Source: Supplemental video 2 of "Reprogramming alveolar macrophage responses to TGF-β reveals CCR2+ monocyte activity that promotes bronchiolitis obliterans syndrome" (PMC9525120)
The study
The authors transplant left lungs between mice, injure the small airways to model chronic rejection (bronchiolitis obliterans syndrome), and ask how alveolar macrophages, monocytes and CD8+ T cells behave in the graft.

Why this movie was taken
To watch T cells and alveolar macrophages together in a living transplanted lung by intravital two-photon microscopy. PD-1+CD49a+CD8+ T cells sorted from rejecting FVB-strain grafts were labelled with CFSE (green) and put into the airway of a transplanted lung in a B6 mouse about 18 h to 1 day earlier. Alveolar macrophages are labelled with PE anti-Siglec-F antibody (red). The paper does not explain blue. Two graft types were filmed: FVB (allogeneic) and B6 (syngeneic control). The file is not labelled; from the order of mention this is probably the B6 control, but that is unsure. Single panel, top view of a 3D volume built from z-sections 2.5 µm apart. Printed clock 0:00 to 15:47 (apparently min:s), 60 frames, about 16 s apart; scale bar 50 µm.

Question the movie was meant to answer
Do the T cells contact alveolar macrophages in this graft, and for how long?

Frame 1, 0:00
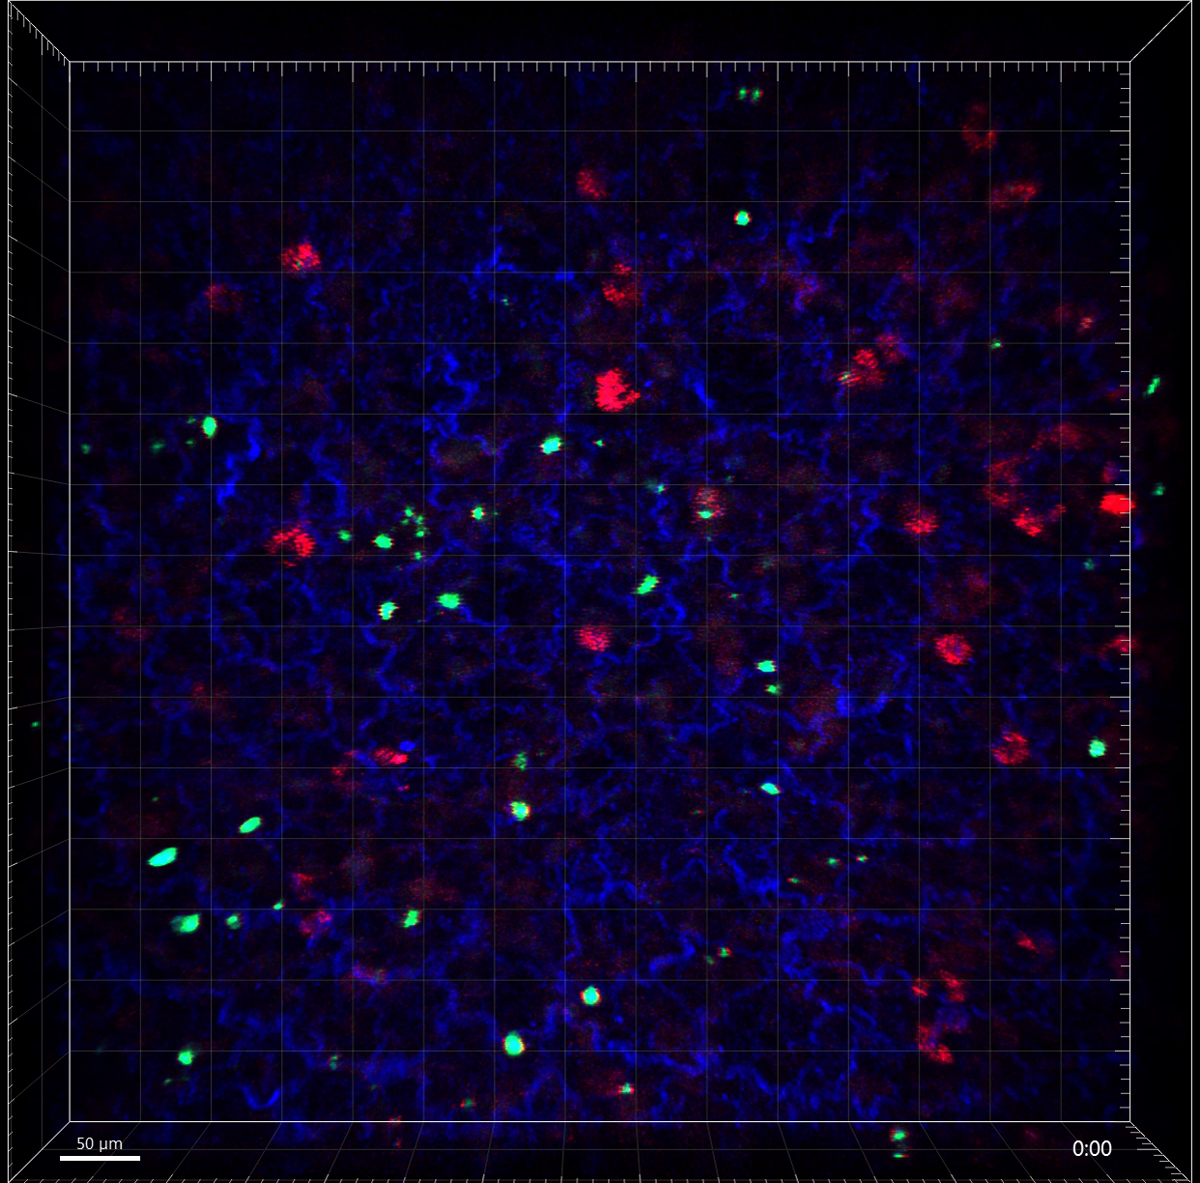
Donor-versus-self recognition is being tested inside the airspaces of a living, transplanted lung. Alveolar macrophages normally reside on the alveolar surface, clearing particles and displaying peptide on MHC to passing T cells. The transferred CD8+ T cells came from rejecting FVB grafts, so many were probably primed against FVB antigens. CD49a, a collagen-binding integrin, is typical of tissue-resident T cells, and PD-1 fits antigen experience. If this is the B6 control, macrophages should lack the FVB antigen, and contacts would be expected to be brief or incidental; in an FVB graft, recognition could hold T cells in place.

About a day after airway delivery, CFSE-bright T cells are scattered singly and in loose groups through the tissue, some compact and round, others elongated as migrating T cells often are. Smaller CFSE specks may be cell fragments or cells only partly within the imaged volume. Siglec-F-labelled macrophages are larger and dispersed, among wavy fibres that are probably septal collagen seen by second-harmonic signal. Most bright T cells lie apart from macrophages, but one overlaps a dim macrophage right of centre, and another, above centre, lies just above a much fainter, diffuse Siglec-F body. Because this view collapses depth, these are only candidate contacts, and their duration is still unknown.

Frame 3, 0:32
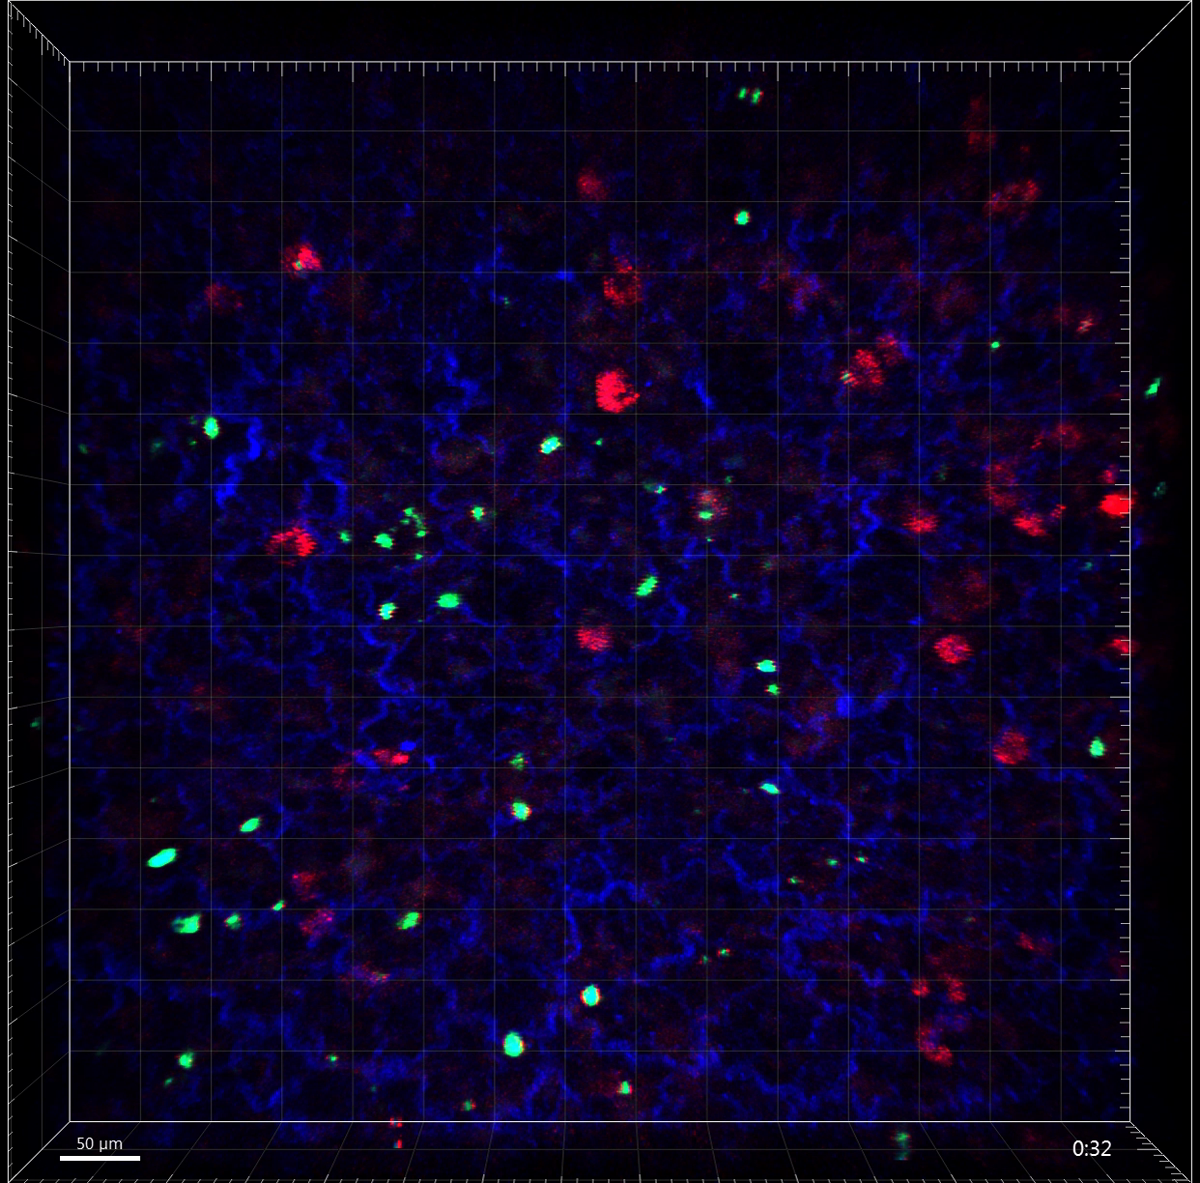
The T cells are holding their places: over these 32 s nearly every CFSE-bright cell stays within a micrometre or two of where it was, including the elongated ones. A T cell crawling at 5-10 µm/min, a common range in other tissues, would have gone about 3-5 µm, so sustained fast migration is unlikely for most of them, although slow crawling or a pause would not yet show. The elongated shapes I linked to migration are therefore not evidence of movement by themselves.

The candidate pair right of centre is still together, with the T cell at the edge of the dim macrophage. A small CFSE speck also stays on a macrophage farther toward the upper right. Because T cells far from any macrophage are just as still, persistence here does not show antigen-driven arrest; adhesion to matrix or confinement in an airspace could do the same. CD49a is not an obvious brake, because although it binds collagen, lung T cells that carry it after influenza have been described as highly motile [PMC8462271]. Some macrophages look fuller or fainter, probably because breathing shifts the imaged depth.

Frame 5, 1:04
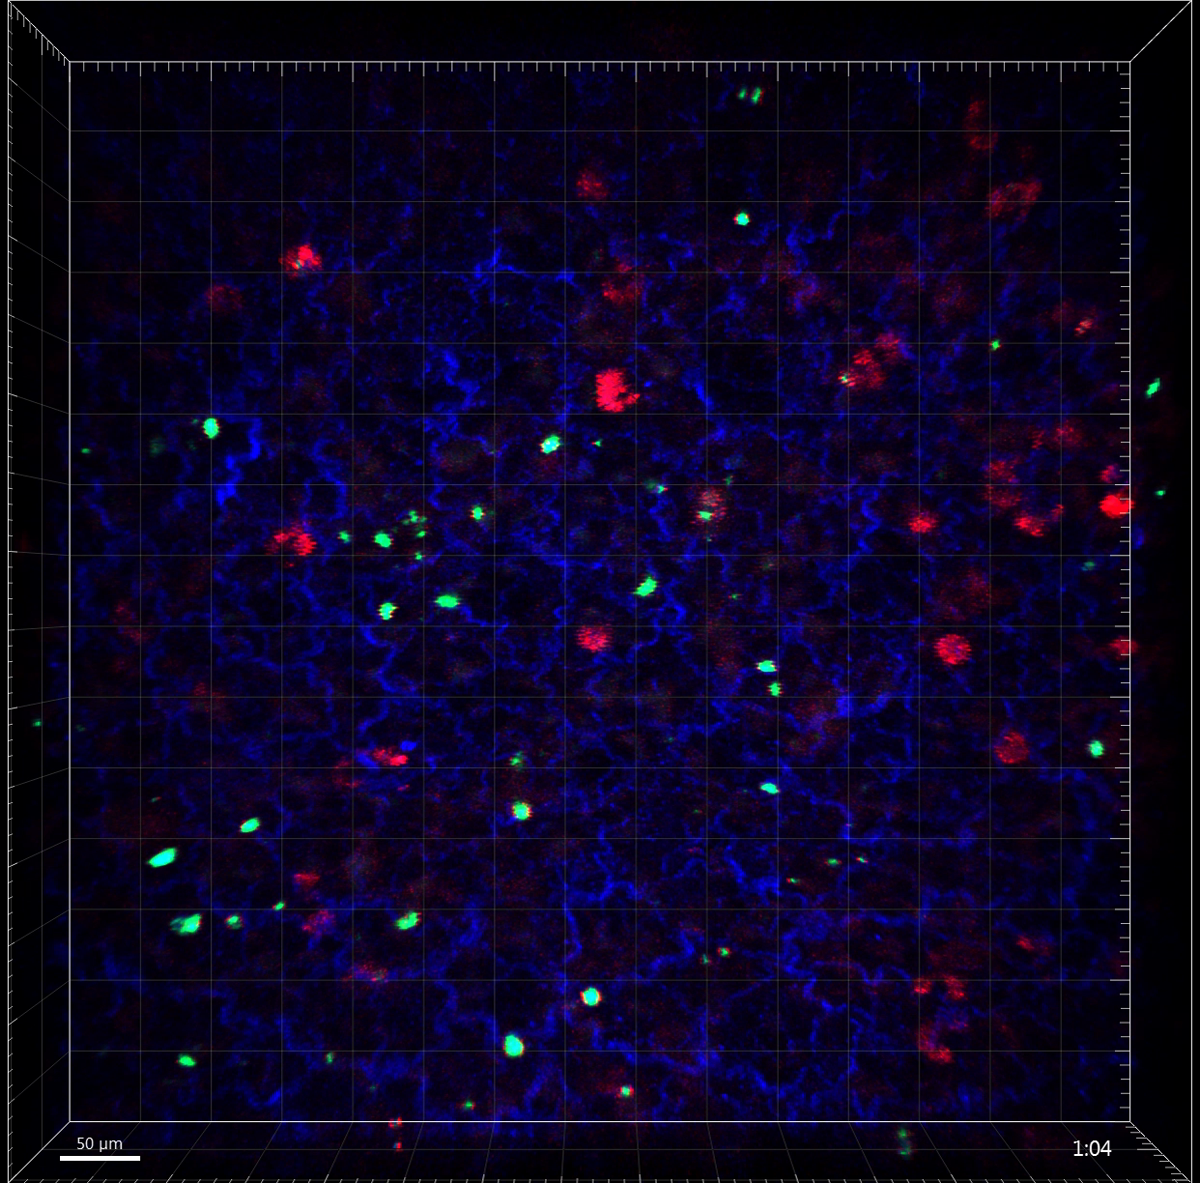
The T cells remain anchored. Over the first 64 s, even the brightest and most elongated CFSE-labelled cells have moved no more than about 3 µm, whereas steady crawling at 5-10 µm/min would have carried them 5-10 µm. Slow crawling and pauses longer than a minute remain possible.

The candidate T cell-macrophage pair right of centre has now stayed together for the full 64 s, with the T cell still at the macrophage's lower edge. That is a minimum duration for their overlap, not proof of membrane contact or of antigen recognition, since isolated T cells are equally still. The CFSE speck on the upper-right macrophage also persists; it could be part of an attached T cell or debris the macrophage has engulfed.

One macrophage above centre loses part of its Siglec-F outline while more septal fibres appear around it, so a shift in imaged depth explains this better than the macrophage moving.

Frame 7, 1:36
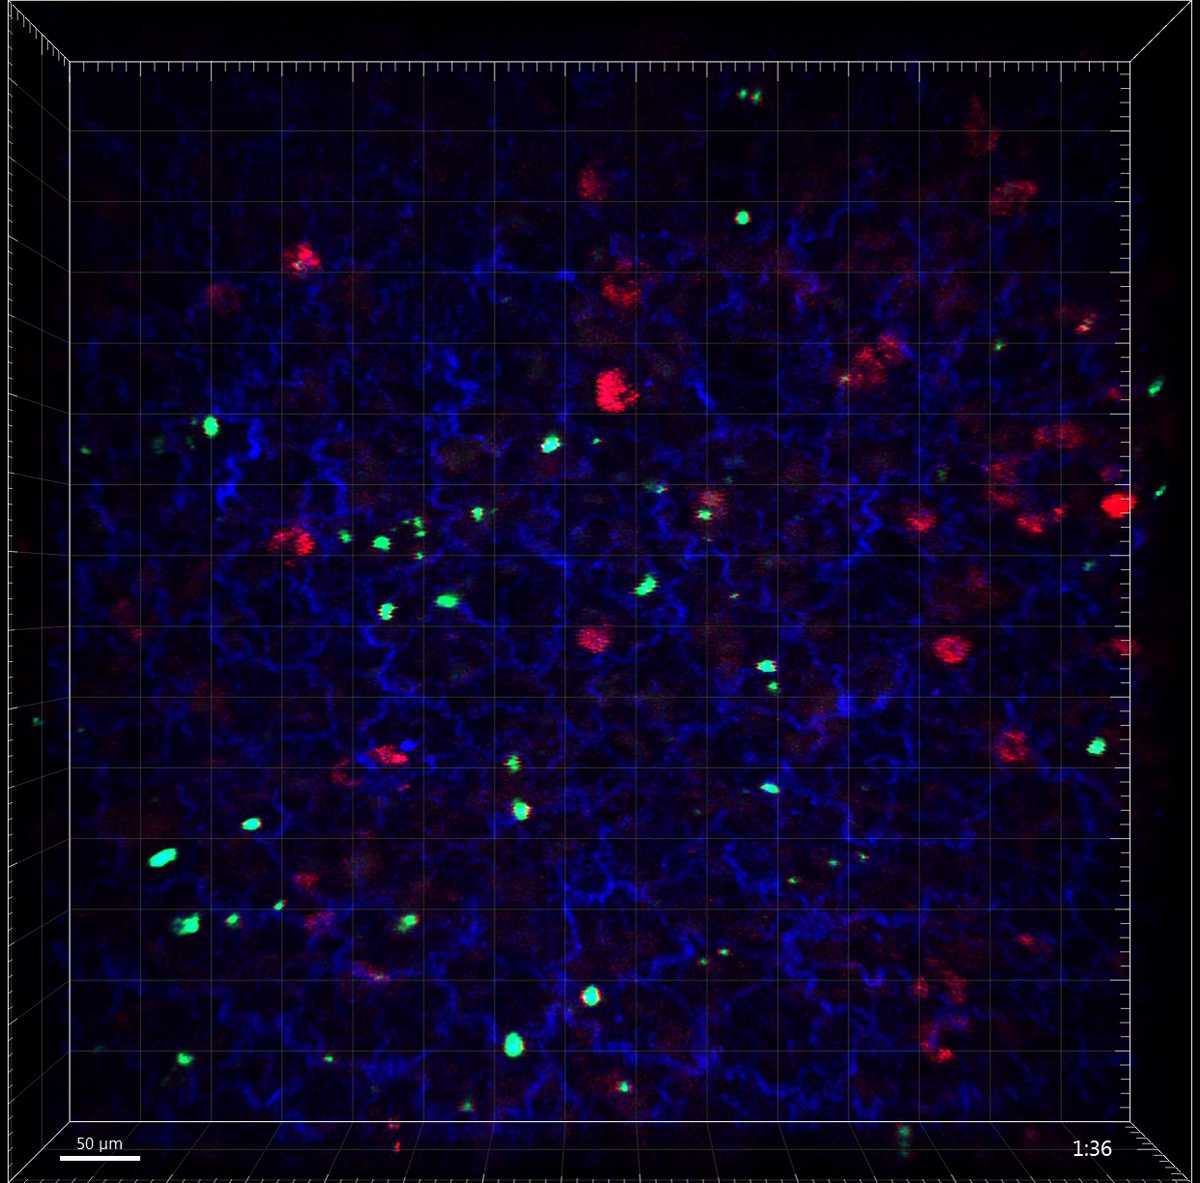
The T cells remain in place as a population. After 96 s, steady crawling at 5-10 µm/min would have carried them 8-16 µm, yet the bright CFSE-labelled cells still sit within a few micrometres of their starting points, which makes sustained migration less likely. One dim cell just above a bright, stationary T cell in the lower centre is a possible exception: it has shifted about 4 µm while its neighbour held still. It also brightened, so it may be crawling slowly, changing shape or showing a different part of its depth.

The candidate T cell-macrophage pair right of centre has now overlapped for at least 96 s, with the T cell still at the macrophage's lower edge. Isolated T cells are just as still, so this persistence remains weak evidence for recognition. The macrophages also hold their sites: the dim one high above centre gains a fuller Siglec-F outline without travelling, probably from depth sampling rather than spreading.

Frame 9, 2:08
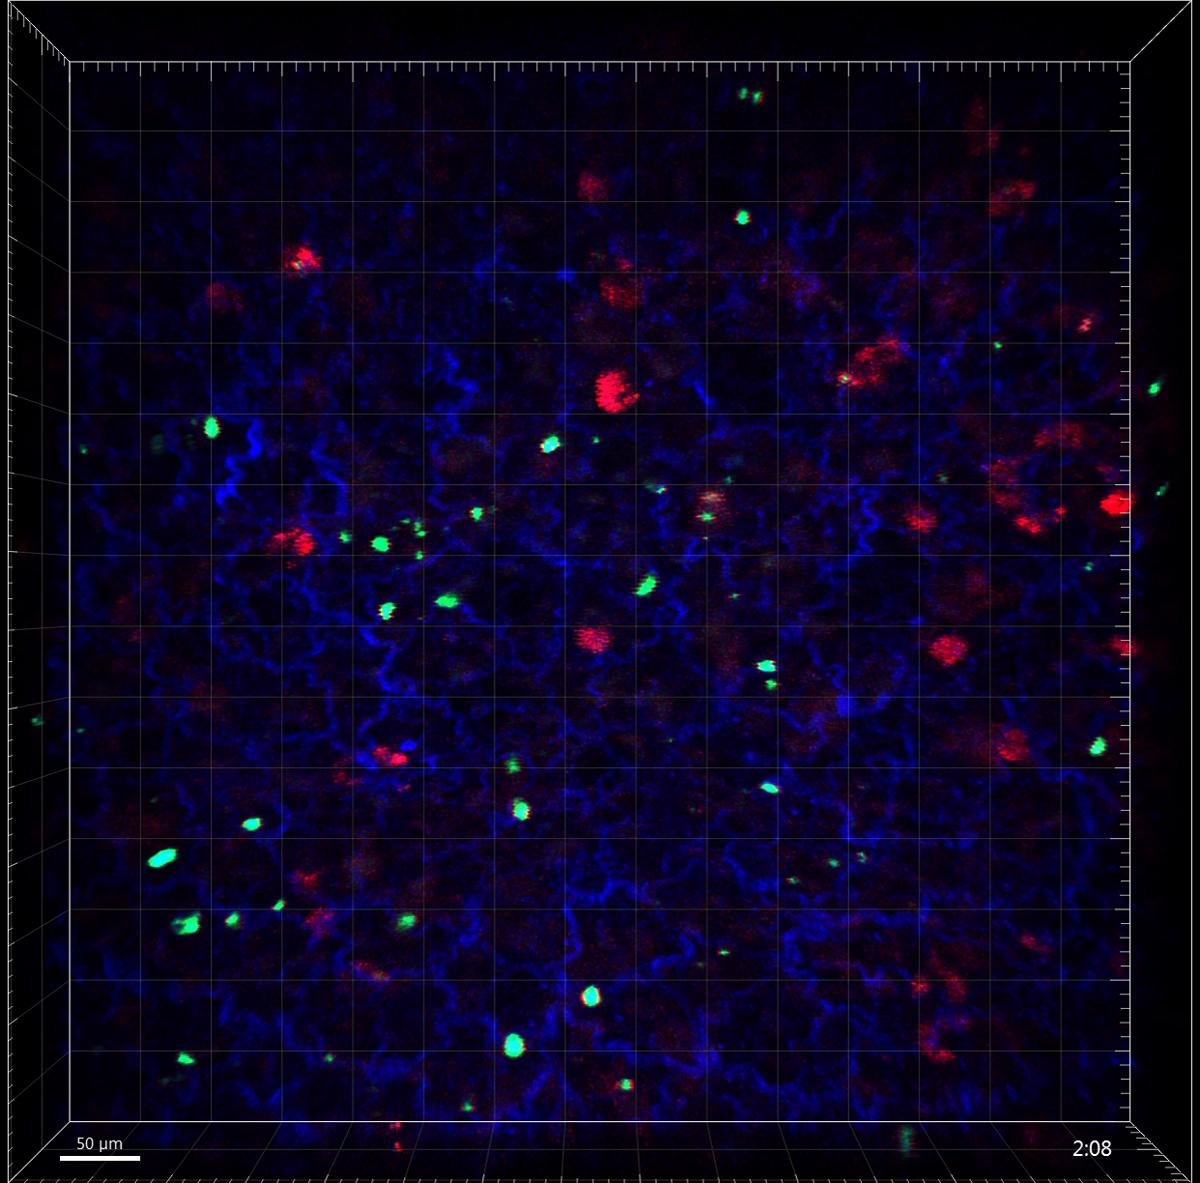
The T cells are still holding position. After 128 s, steady crawling at 5-10 µm/min would have covered about 11-21 µm, yet the bright CFSE-labelled cells remain within a few micrometres of where they began. The possible exception in the lower centre has gone little farther, but it has not returned either: that dim cell stays about 4 µm from its starting point although its CFSE signal has fallen back toward its earlier level. The brightening was therefore probably depth sampling, whereas the small shift looks like real creeping or a lasting change of shape.

The candidate pair right of centre has now overlapped for at least 128 s, with the T cell still at the macrophage's lower edge, and the CFSE speck remains on the upper-right macrophage. Neither association has broken, but stillness away from macrophages continues to argue against reading this as antigen-driven arrest.

A diffuse Siglec-F haze has appeared beside one macrophage near the right side, while its brighter body stays put. This is probably a neighbouring macrophage or another part of the same cell entering the imaged depth, although slow spreading cannot be excluded.

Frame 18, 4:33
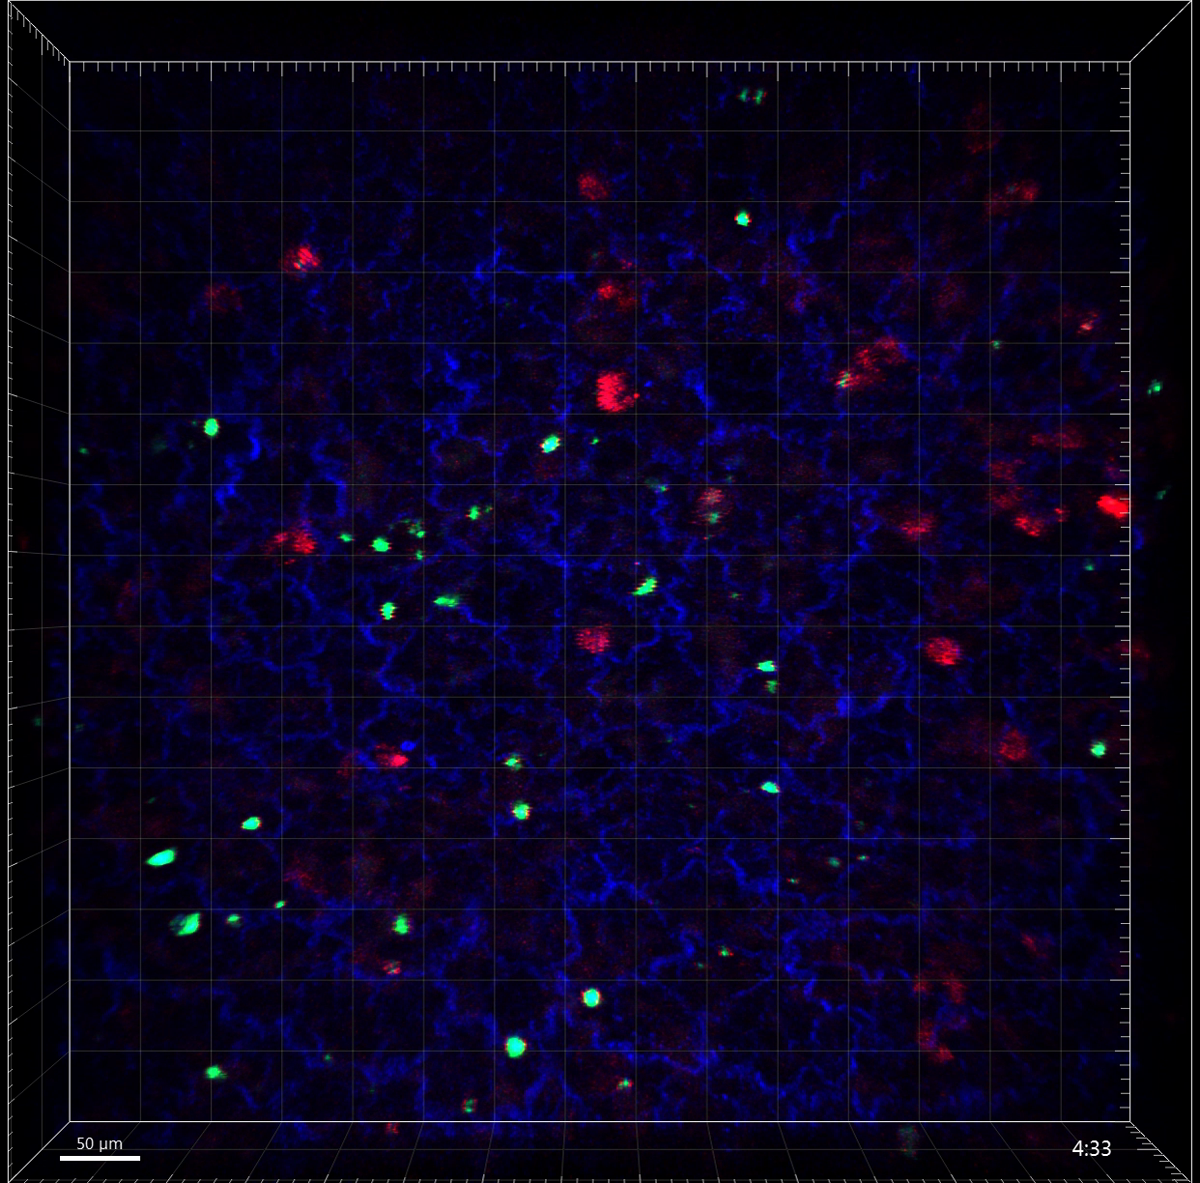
The T cells are still mostly anchored: over 4 min 33 s, steady crawling at 5-10 µm/min would have carried them about 23-46 µm, yet nearly all bright CFSE-labelled cells remain within about 3 µm of where they began.

Two T cells in the lower left break the pattern. The farthest one held its place until 3:13 and lay about 22 µm away by the next frame, at 3:29, then stopped again, while nearby septal fibres barely shifted. At more than 80 µm/min this is too fast for ordinary crawling, so it may have detached and been carried by airspace fluid before lodging again, or one cell may have left the imaged depth as another entered. The second, near two dim macrophages, crept about 7 µm by 3:13 and then stayed put; at roughly 2 µm/min, that fits slow crawling and resembles average CD8+ T cell speeds at some stages of influenza in the mouse trachea [PMC5028057]. No clear macrophage contact marks any of these sites.

The candidate pair right of centre still overlaps, setting its minimum duration at 4 min 33 s. Its T cell has slid about 6 µm along the macrophage's lower border, roughly twice as far as the macrophage moved, so it is not rigidly fixed there. The CFSE speck persists on the upper-right macrophage. Isolated T cells are equally persistent, so neither association demonstrates recognition.

